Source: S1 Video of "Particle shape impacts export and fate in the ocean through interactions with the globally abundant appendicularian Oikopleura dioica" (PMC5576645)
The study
The authors offer synthetic polystyrene beads, spheres and stretched prolate spheroids, to the planktonic filter-feeder Oikopleura dioica (an appendicularian), and test whether particle shape affects how particles are handled. The animal lives in a mucous house; inside it, the food-concentrating filter is a tangential filter that excludes water and concentrates particles.

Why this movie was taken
To see single elongated beads in the food-concentrating filter. A live, immature day-6 animal in a glass dish was filmed through a 10x objective at 120 frames per second. Beads are about 22 x 7.8 µm; the methods also mention 10 µm spheres in the suspension, but the caption names only spheroids. Single greyscale view, no fluorescent marker. Beads look bright, apparently because the images were inverted. For the orientation analysis, frames were registered to correct for inflation and deflation of the mesh; the black edges probably come from this. No clock or scale bar is visible in the supplied frames; playback speed is not stated.

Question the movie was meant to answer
How do elongated beads move through the filter, and how are they oriented relative to the flow?

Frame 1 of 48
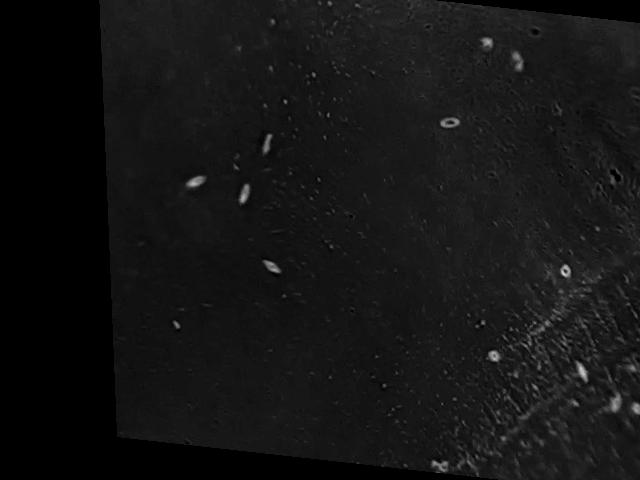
Oikopleura feeds through a mucous house that its trunk epithelium secretes. From other work, the beating tail pumps water onto the food-concentrating filter, fine meshes through which water leaks out, while particles too large to pass are concentrated and moved in steps to the mouth. Tail beating inflates the filter and lengthens its elastic fibres, and an arrest lets them relax; the sudden re-lengthening when beating resumes is thought to detach stuck particles (PMC10688231).

The spheroids test what shape adds to this. An elongated bead could align with the flow, tumble, or catch on the mesh, and each would change how it travels to the mouth.

Here the filter holds a sparse load of single beads, far enough apart that most should move independently. They share no obvious orientation: among four slender beads grouped on one side, two stand steeply while the others slant in opposite directions. The rounder profiles may be spheroids tilted toward end-on or 10 µm spheres. The streaked, ridged region opposite this group is probably structured filter wall, with fine particles on or near it. One frame cannot show flow direction, or which beads are moving and which are stuck.

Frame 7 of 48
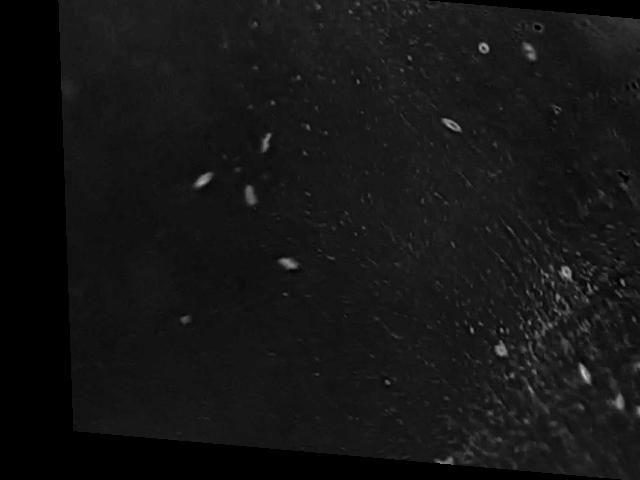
The spheroids are turning as well as drifting, and each does so at its own pace, as expected if local shear or contact with the mesh acts on every bead separately. The lowest of the four grouped beads advances almost a bead length toward the ridged side, while the uppermost barely shifts. Turning is not tied to travel. The open-ringed spheroid nearly keeps its place yet swings from near level to a clear slant, opposite in sense to the turning of the grouped beads. The middle bead of that group passes through upright and looks blunter, so it is probably also tilting out of plane.

From other work, elongated particles in shear tumble rather than hold one angle. The near-stationary beads may be held on the mesh or lie in slow fluid beside it.

The registration shifts steadily and the ridges lose their order, so the filter is probably moving or deforming. Small drifts could be leftover mesh motion, but opposite rotations could not come from one whole-image correction.

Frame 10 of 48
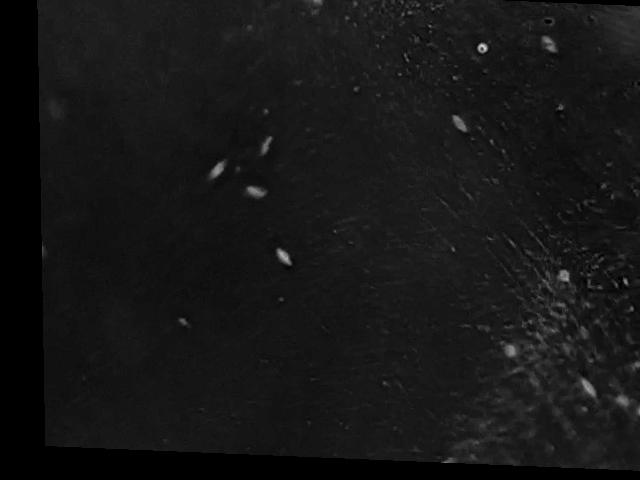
The flow between the filter meshes is still tumbling the spheroids, but neighbouring beads now turn in opposite senses, so the torque on them varies over a few bead lengths. The middle bead of the group swings from nearly upright to nearly level while shifting only a fraction of its length, and its turning slows as it levels. Known shear tumbling is quick across the flow and slow near alignment, so this slowing fits, though mesh contact could also brake the bead.

The leftmost bead turns the same way while advancing toward the ridged side. The lowest bead turns the other way and slips slightly back, ending its earlier advance; it has probably met the mesh or entered different local flow. Its turning now matches that of the open-ringed spheroid, so sense of rotation no longer separates the group from the rest.

The uppermost bead and the ringed round particle stay almost fixed as the registration shifts, so both are probably held by the filter and moving with it.

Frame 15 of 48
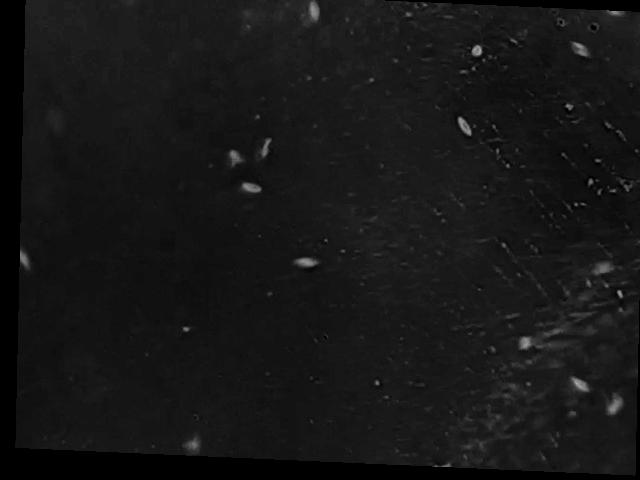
The current is now carrying more beads toward the ridged side, and the lowest bead of the group has probably come free of whatever stalled it. That bead first turns quickly from a steep slant, then levels along its path, while its travel speeds up to total about one bead length. This fits shear tumbling, or a tip swinging off the mesh. Beside the ridged wall, a spheroid that had sat nearly end-on turns toward level and is swept about one and a half bead lengths, whereas a slanted neighbour slips slightly back, so release differs from bead to bead.

Alignment alone does not ensure transport: the middle bead stays almost level but hardly moves, so it is probably in slow fluid or against the mesh. The leftmost bead keeps advancing, turns upright and becomes short and blunt, so its rotation is probably three-dimensional.

The ringed round particle farther from the group lengthens into an oval and then shortens again while nearly in place. It is probably a spheroid seen end-on, rocking at a loose contact rather than rigidly held.

Streaks in the ridged wall change from steep to shallower slants, perhaps because filter movement brings another layer into focus.

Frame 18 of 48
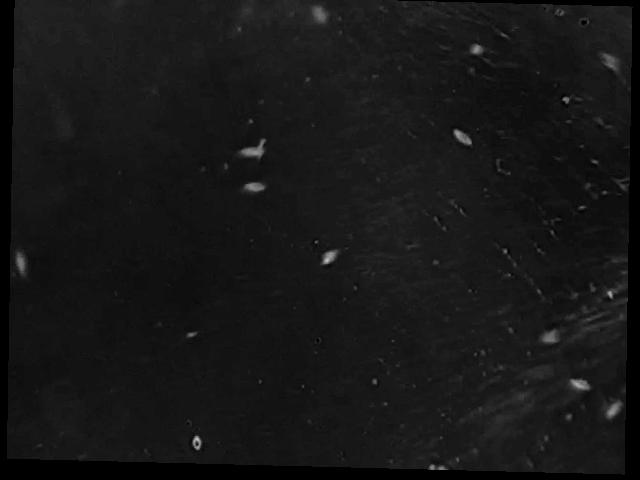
The flow keeps carrying the free spheroids toward the ridged side, and it tumbles them in three dimensions as they go. The lowest bead of the group starts level, shortens to a blunt, nearly end-on profile, then lengthens again at a rising slant. It covers about a bead length but slows as it turns. Its earlier levelling was therefore a phase of a tumble, not a stable alignment.

The leftmost bead swings from blunt to level along its path and runs up to the uppermost bead, which hardly moves. Its advance stays steady, about a fifth of a bead length per frame, even as the two images meet. It therefore shows no braking against an obstacle, and the two probably overlap at different depths. The middle bead, also level, still barely travels.

Two blurred beads near the ridges and one farther up the same side move the same way, which supports a common flow direction. A line of fine particles there holds its place, probably stuck to the mesh. Meanwhile the ringed round particle blurs as another bead sharpens, so the filter may have shifted in depth.

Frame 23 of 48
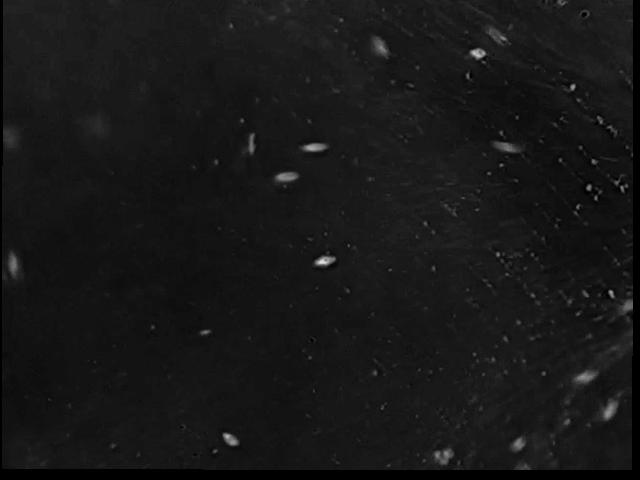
A surge of flow now sweeps the filter: beads in the group, near the ridged wall and at the far edges speed up within a few frames of one another, the fastest covering about four-fifths of a bead length per frame. Such a shared rise points to stronger pumping, probably by the tail out of view, rather than to separate releases. Several spheroids travel with their long axes lying close to their path.

The leftmost bead crosses the uppermost one without pausing or turning, and travels nearly three bead lengths, as expected if the two lie at different depths. The upright bead is probably held on the mesh, since it keeps its place among nearby fine particles.

The middle bead, slow until now, advances over a bead length while nearly level, so its near-stationary spell was temporary. Nearer the ridged wall, another spheroid barely moves at first, then speeds up as it turns from a slant toward level. It may have swung free of a mesh contact or entered faster fluid.

The lowest bead takes no part. Stopped after its tumble, it slips slightly back while its slant gradually falls toward level, as expected for a bead resting on the mesh. Fine particles remain visible beside the fading ridges, so the filter may have shifted in depth.

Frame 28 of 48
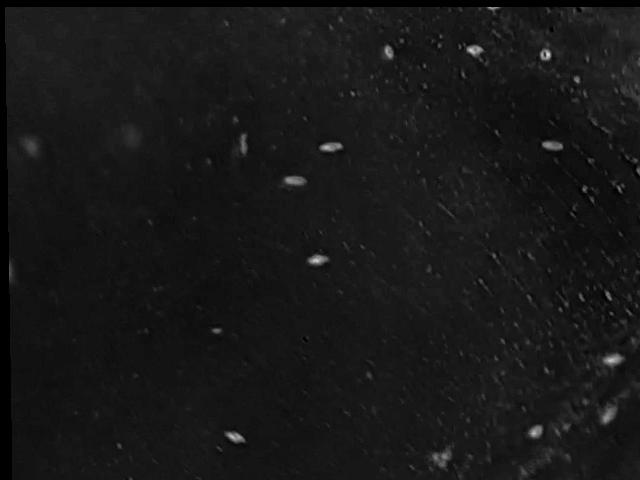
The current through the filter is dying away, probably in a gap in tail pumping, though the tail is out of view. Beads across the filter brake together: the two level beads of the group, the small bead below them and those by the ridged wall all advance early, then nearly stop. Such a shared stop points to lost flow, unlike the earlier stalls of single beads, where mesh contact was plausible. From other work, particle motion ceases when the tail stops, and flow then reverses once the tail lets go of its chamber (PMC10688231). Most beads here stop without a strong backflow, so a full arrest is not shown; a gap between strokes would also do.

Turning fades as well, as expected when shear drops. Near the wall, one spheroid tumbles from a slant to a ringed, nearly end-on profile and stays there, while its level neighbour travels about two bead lengths before stopping level. Beads are thus left at different angles.

Oblique rows of fine particles sharpen as the registration shifts, consistent with the mesh deflating into focus. The upright bead and the lowest bead drift slightly back, as fine particles near the upright one do, so both are probably still held. Two blurred beads on the far side keep moving, probably at another depth.

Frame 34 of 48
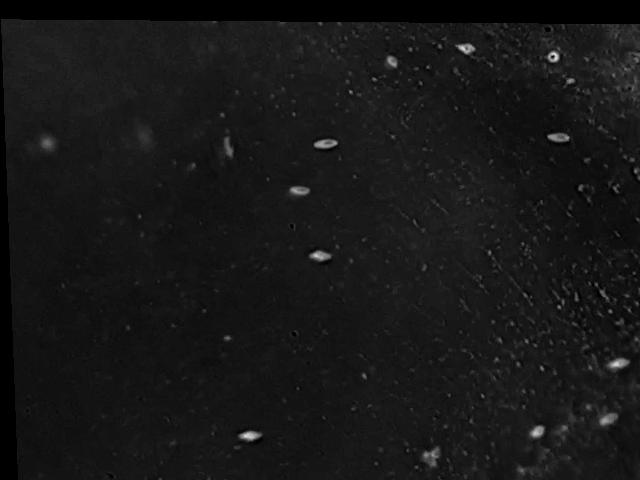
The lull passes its quietest point, and the filter then begins to deform while transport stays weak: no spheroid resumes the earlier fast travel, and most shift by less than a bead length. Beads this small have almost no inertia and cannot coast, so the remaining creep needs weak flow or a moving mesh.

The mesh does move. The upright bead and nearby fine particles, nearly still at first, draw away from the ridged side at a growing pace, and the bead tips slightly, while fine particles near the ridges stay put. The stretch of filter between them is therefore lengthening, which fits the start of reinflation better than further deflation, although a single registration could leave part of this shift. Against that backward shift, the middle bead, the small bead and the two blurred beads creep toward the ridged side, and the lowest bead begins to do so, so some transport persists.

Turning is slow but not over. The spheroid farthest below the group swings from a slant to level as it drifts, and one by the ridged wall turns from steep to shallow. The three level beads hold their angle, so weak shear is not turning every bead alike. Their new dark cores probably reflect a shift in focus.

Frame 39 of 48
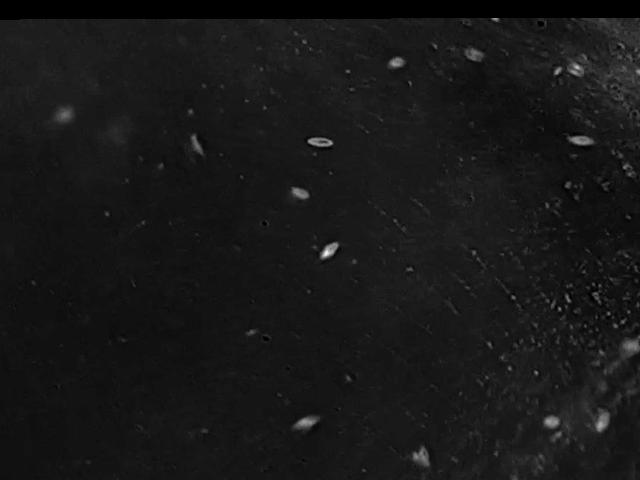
The filter is pulled longer and the flow then surges, as expected if the tail, out of view, is reinflating it. The upright bead and nearby fine particles draw away from the ridged side faster than at any earlier time, over a bead length in all, while fine particles near the ridges barely shift; registration could add to this. That pull slackens just as beads far apart speed up together: the spheroid farthest below the group gains speed throughout and travels about two and a half bead lengths, while the small bead, the level bead near the ridged wall and one blurred bead creep, then quicken. From other work, sudden lengthening of the mesh fibres on reinflation detaches particles (PMC10688231).

Tumbling comes with the stretch. The two lower level beads of the group shorten to nearly round, end-on profiles, then lengthen at new slants, before most of the pickup in travel. The moving mesh may have nudged them, or the local shear may have risen first. The lowest one no longer follows the backward-moving mesh, so it is not firmly held; the upright bead does, so it probably is. Yet the uppermost level bead and the one near the wall stay level, so their alignment outlasts the lull. Fine particles fade across the filter, consistent with the mesh reinflating out of focus.

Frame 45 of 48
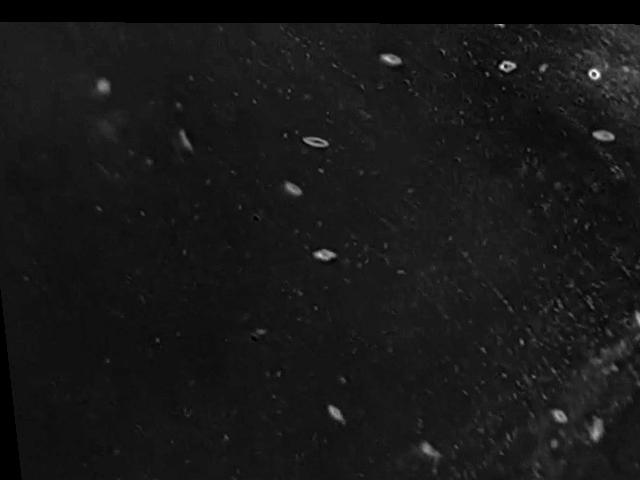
The renewed flow proves to be a brief pulse, and the filter then quietens again. The spheroid farthest below the group, the level one near the ridged wall and those above it advance early, then brake together, with the first covering about a bead length in all. Fine particles sharpen across the filter, consistent with the mesh returning to focus as it slackens.

The two surges peak about 18 frames apart. If every frame filmed at 120 per second is shown, that is about 0.15 s, close to one tail beat in this species at 15 °C, 6.5 beats per second (PMC10688231). Each pulse may therefore be a single stroke rather than a bout of beating between pauses, but the tail is out of view and the playback rate is not stated.

Turning outlasts travel. The far-below spheroid passes through level and keeps tipping to a steep opposite slant as its advance fades, while the group's lowest bead rotates to level almost in place. Moving mesh or weak residual shear could turn them. By contrast, a spheroid by the wall becomes end-on early and stays so.

The group's middle bead and the upright bead drift back with fine particles, so the mesh probably carries both. One blurred bead keeps advancing, so the lull is uneven, perhaps with depth.

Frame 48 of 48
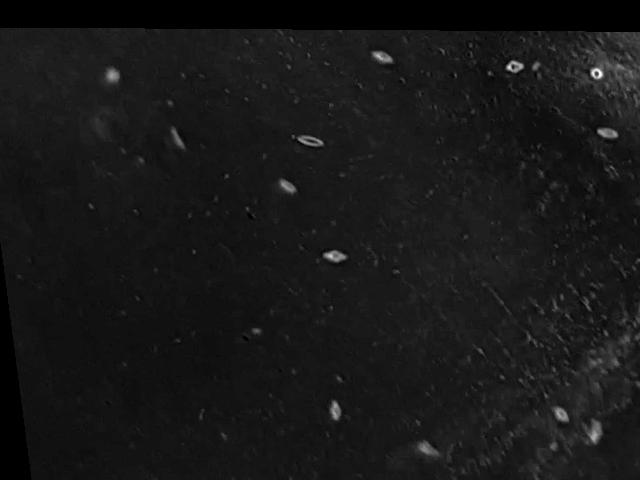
The filter stays slack, and the mesh is probably still shifting backward while weak residual flow moves only the beads free of it. The upright bead, the group's middle bead and the uppermost level bead drift back steadily at nearly the pace of the fine particles, so all three probably travel with the mesh. The lowest bead, level throughout, instead creeps less than half a bead length toward the ridged side, as do one bead near the wall and a blurred bead. One fine particle also moves forward until it reaches the tip of the uppermost level bead, although this could be overlap in depth.

The far-below spheroid continues its earlier turn from a slant to upright almost in place, then slows, so weak shear or a mesh contact still turns it. The bead by the wall stays end-on. The spheroids therefore end at mixed angles: several lie near the transport direction, but tumbling, contact and pauses prevent one shared orientation.

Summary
*Oikopleura* feeds through a mucous house. From other work, its tail drives water onto the fine meshes of the food-concentrating filter, where water leaks out and retained particles detach, move and reattach toward the mouth (PMC10688231). The movie shows no clock, so times are frame numbers.

In frames 1–18, free spheroids travel intermittently toward the ridged side, tumbling at different rates and in opposite senses. Around frames 19–22 beads across the filter surge together; one passes another that stays with nearby fine particles, so the latter is probably held on the mesh.

By frame 28 distant beads have braked together. From about frame 30 the mesh near the group draws away from the ridged side, fastest at frames 35–37, so the filter appears to lengthen. A second shared surge peaks at frames 38–39 and fades by 43. Through frame 48, some beads drift back with fine particles while others creep forward. Fine particles sharpen in the lulls and fade in the surges, consistent with the mesh slackening into focus and reinflating out of it. Pulsed tail pumping probably drives this, but the tail is out of view.

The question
Partly answered. The beads move in starts and stops and tumble in three dimensions, with no fixed angle. Faster beads do tend to point along their path: among elongated profiles moving at least about a sixth of a bead length per frame, roughly 70% lie within 30° of their direction of travel, against about 40% of slow ones and 33% expected at random. Blunt, end-on views were left out, and motion blur may add to the alignment.

Alignment is neither lasting nor sufficient. Frames 15–18 show a bead levelling, turning nearly end-on and lengthening again; frames 35–39 show the same bead repeat this. Level beads can also sit almost still, as in frames 15 and 28. Flow direction is inferred from the beads themselves. Few beads, a two-dimensional view and residual mesh motion prevent a firm estimate of preferred orientation or its cause.

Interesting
1. Two shared surges peak about 18 frames apart. If the frames are consecutive at 120 per second, this is about 0.15 s, close to one tail beat at 15 °C (PMC10688231). Single strokes, rather than full arrests, may move food in steps. Confidence: high for the surges, low for their cause. Test: film tail and beads together with a known frame rate.

2. The mesh near the group pulls away from the ridged side just before the second surge, and two level beads tumble end-on during the pull. Reinflation may turn or free particles before flow carries them. Confidence: moderate, because registration could distort the stretch. Test: track mesh marks and beads in unregistered footage, comparing spheres with spheroids.

3. Fine particles form oblique rows that come and go (frames 15, 28). The rows may mark mesh fibres or seams between filter layers where small particles lodge. Confidence: moderate for the rows, low for their cause. Test: stain the house mucus and image it at higher magnification with fluorescent microbeads.

